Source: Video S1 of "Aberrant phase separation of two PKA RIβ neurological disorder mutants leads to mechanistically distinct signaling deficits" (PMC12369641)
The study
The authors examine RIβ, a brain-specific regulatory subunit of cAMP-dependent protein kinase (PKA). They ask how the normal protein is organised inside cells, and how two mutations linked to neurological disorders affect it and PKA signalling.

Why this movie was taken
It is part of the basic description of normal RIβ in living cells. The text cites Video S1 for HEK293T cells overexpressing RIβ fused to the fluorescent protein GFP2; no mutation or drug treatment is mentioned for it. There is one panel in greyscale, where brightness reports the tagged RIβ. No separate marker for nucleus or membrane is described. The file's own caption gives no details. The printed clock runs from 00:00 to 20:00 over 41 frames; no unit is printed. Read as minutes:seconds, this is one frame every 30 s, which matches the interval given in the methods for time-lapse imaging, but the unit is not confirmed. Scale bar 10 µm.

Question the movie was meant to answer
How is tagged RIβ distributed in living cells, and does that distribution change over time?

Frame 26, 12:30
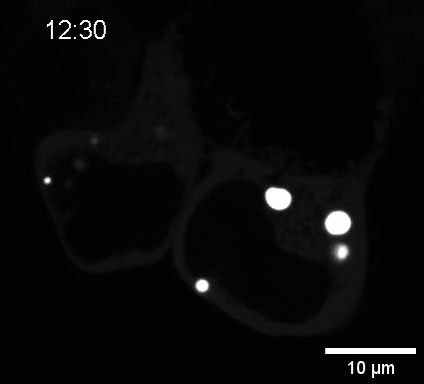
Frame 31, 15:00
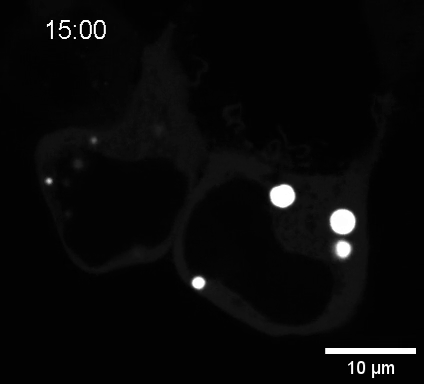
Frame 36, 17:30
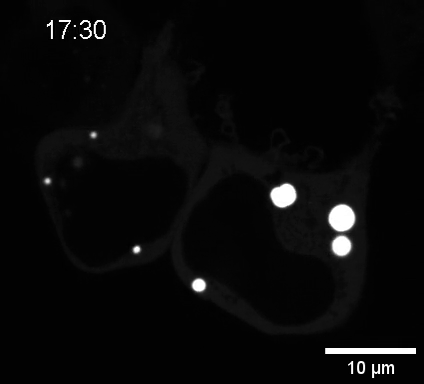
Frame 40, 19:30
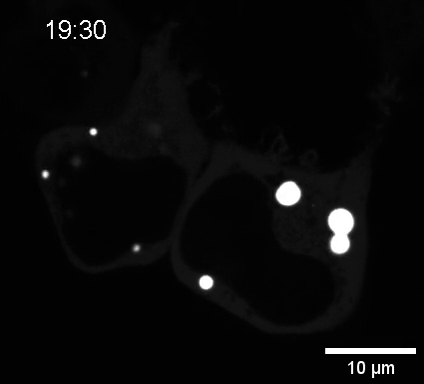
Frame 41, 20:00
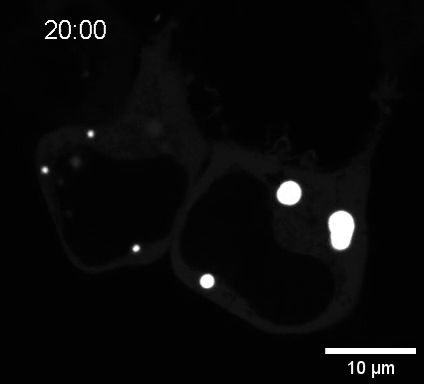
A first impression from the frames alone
A single fusion gives a rough clock for how viscous the RIβ bodies are. Seen: a thin gap at 19:00, a neck at 19:30, and a pear with the neck nearly as wide as the small lobe at 20:00, while the pair shortens and its section area stays similar. Established: liquid drops coalesce at a rate set by viscosity, surface tension and size. Inference: micrometre-sized bodies that need more than one 30 s step to become round would be viscous liquids, slower than very fluid condensates but not arrested. This is interesting beside the gel-like behaviour reported for large RIα puncta in MIN6 cells, although the interval is too coarse for a real rate, saturation widens the neck, and the movie ends before rounding is complete.

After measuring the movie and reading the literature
Two large RIβ droplets merge over about a minute
In the one merger seen in this movie, two micrometre-sized blobs of the brain protein RIβ touch and become a single pear shape within 30 to 60 seconds, which suits slow liquid drops but cannot say how thick they are.

The decisive tests for a viscosity clock cannot be run here: there is one merging pair, two frames after contact, no range of sizes, clipped interiors and no other movie. What follows rests on that single event.

In the right-hand cell two RIβ bodies, about 3.0 and 2.2 µm across, merge in the last three frames. At 19:00 an unsaturated dip still separates them; the faint bridge is blur. At 19:30 they are joined, but blurred, clipped spheres that barely overlap give almost the same neck, so contact could have come at any point in the preceding 30 s. At 20:00 they form a pear without a clear waist. Length falls from 5.3 to 4.3 µm while estimated volume stays constant within about 5%. Two hard spheres that touch and tilt in depth fail badly to give this outline. Interpenetrating spheres with the small radius enlarged by one pixel come within about 2 px, so the outline shows that the bodies now share space but says little about how the neck filled. Because the interior is saturated, two soft bodies pressed together without mixing are not excluded. Coalescence remains much the likeliest (about 85%).

If excess length decays exponentially, the last interval gives about 50 s, or roughly 20 s/µm (10-50) for viscosity over surface tension by a published formula. This is inference. Surface tension, surrounding cytoplasm, pushing forces and elasticity are untested; in human nucleoli the surroundings set the time. 'Slow but not arrested' fits this pair; 'a clock for how viscous the bodies are' does not follow. Some shapes also stay non-round for minutes in the same cell: the notch in body 1 and the egg shape of body 2. A dark compartment may hold the notch; the egg shape is unexplained.

The source paper already makes the main point. It states that new RIβ puncta coalesce on the minute timescale and Fig. 1H shows two puncta, then an elongated pair, then a round one at the same 30 s spacing. Fig. S1G shows necked droplets of pure protein. Against a simple liquid reading, the paper's L50R condensates, called gel-like, also fuse over minutes (Fig. 5J). The contrast with gel-like RIα puncta in MIN6 cells is therefore only suggestive: isoform, cell and assay differ.

What is left as new is small: one fusion between large bodies in a cell with no reported stimulation, and an order-of-magnitude rate. Fast, unsaturated imaging of many pairs with size scaling would be needed.

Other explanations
1. Soft bodies pressed together with a hidden interface, no mixing (about 8%). For: interiors are clipped, so an interface could not be seen; plain overlap with radius +1 px fits to about 2 px. Against: the outer outline has no sharp waist at 20:00 and the pair keeps shortening at constant volume. Not tested.
2. Hard bodies touching, tilted in depth (about 2%). For: the small body moved in z earlier. Against: predicted neck and lower lobe are far too small.
3. Fusion of membrane vesicles filled with RIβ (about 3%). For: no membrane marker. Against: pure RIβ forms fusing droplets (Fig. S1G) and puncta exchange with cytosol (Fig. 1E).
4. Given fusion, rate set by low surface tension or the surroundings, not by droplet viscosity (30-40%). For: in human nucleoli the surrounding medium sets the time. Not separable here.
5. Given fusion, a viscoelastic or partly gelled body (20-30%, overlaps 4). For: viscoelasticity changes fusion speed; gel-like L50R puncta also fuse. Against: WT RIβ puncta recover in FRAP (Fig. 1E). Not separable here.
6. Clock not minutes:seconds (under 5%). For: text says 'seconds timescale'. Against: 30 s interval in methods (stated under epifluorescence) and the slow compartment shrinkage fit minutes.

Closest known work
Nearest: PMC12369641 (source, opened). Same protein, cell type and minute-scale fusion. Left as new: one fusion between large bodies in a cell with no reported stimulation, with an order-of-magnitude rate.
PMC12289088 (opened): RIα in MIN6 cells; new puncta coalesce on the minute scale, large pre-formed puncta recover slowly (t1/2 41.6 s, recovery 0.30) and are called gel-like. Different isoform, cell and assay, so no contradiction.
PMC8514506 (opened): synthetic droplets, fusion time proportional to radius, 0.03-1.8 s at R = 3 µm; faster than here.
PMC6879204 (opened): human nucleoli take hours to round; slower, limited by nucleoplasm.
PMC8613291, PMC11531844, PMC12443466: search results only, not opened.

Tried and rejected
Neck-growth law: not attempted, only two frames after contact and the f40 neck is explained by blur plus slight overlap. My earlier claim that the f41 neck is clearly wider than rigid overlap was weakened when I let the small radius grow by 1 px. My first neck search caught the tapering end of the body in f40-41 and was redone. Dent of body 1 as a clock: rejected, the indenting compartment shrinks too. Notch in body 1 at f33-37 (about 2 min): goes against fast relaxation if free, but a dark structure sits in it; body 1 is nearly round by f39-41. Body 2 non-round at f17-22 (aspect ratio 0.78-0.88) for about 2.5 min with no identified cause: unexplained, could mean slow relaxation or outside force. Searches for fusion rates of PKA condensates found none.

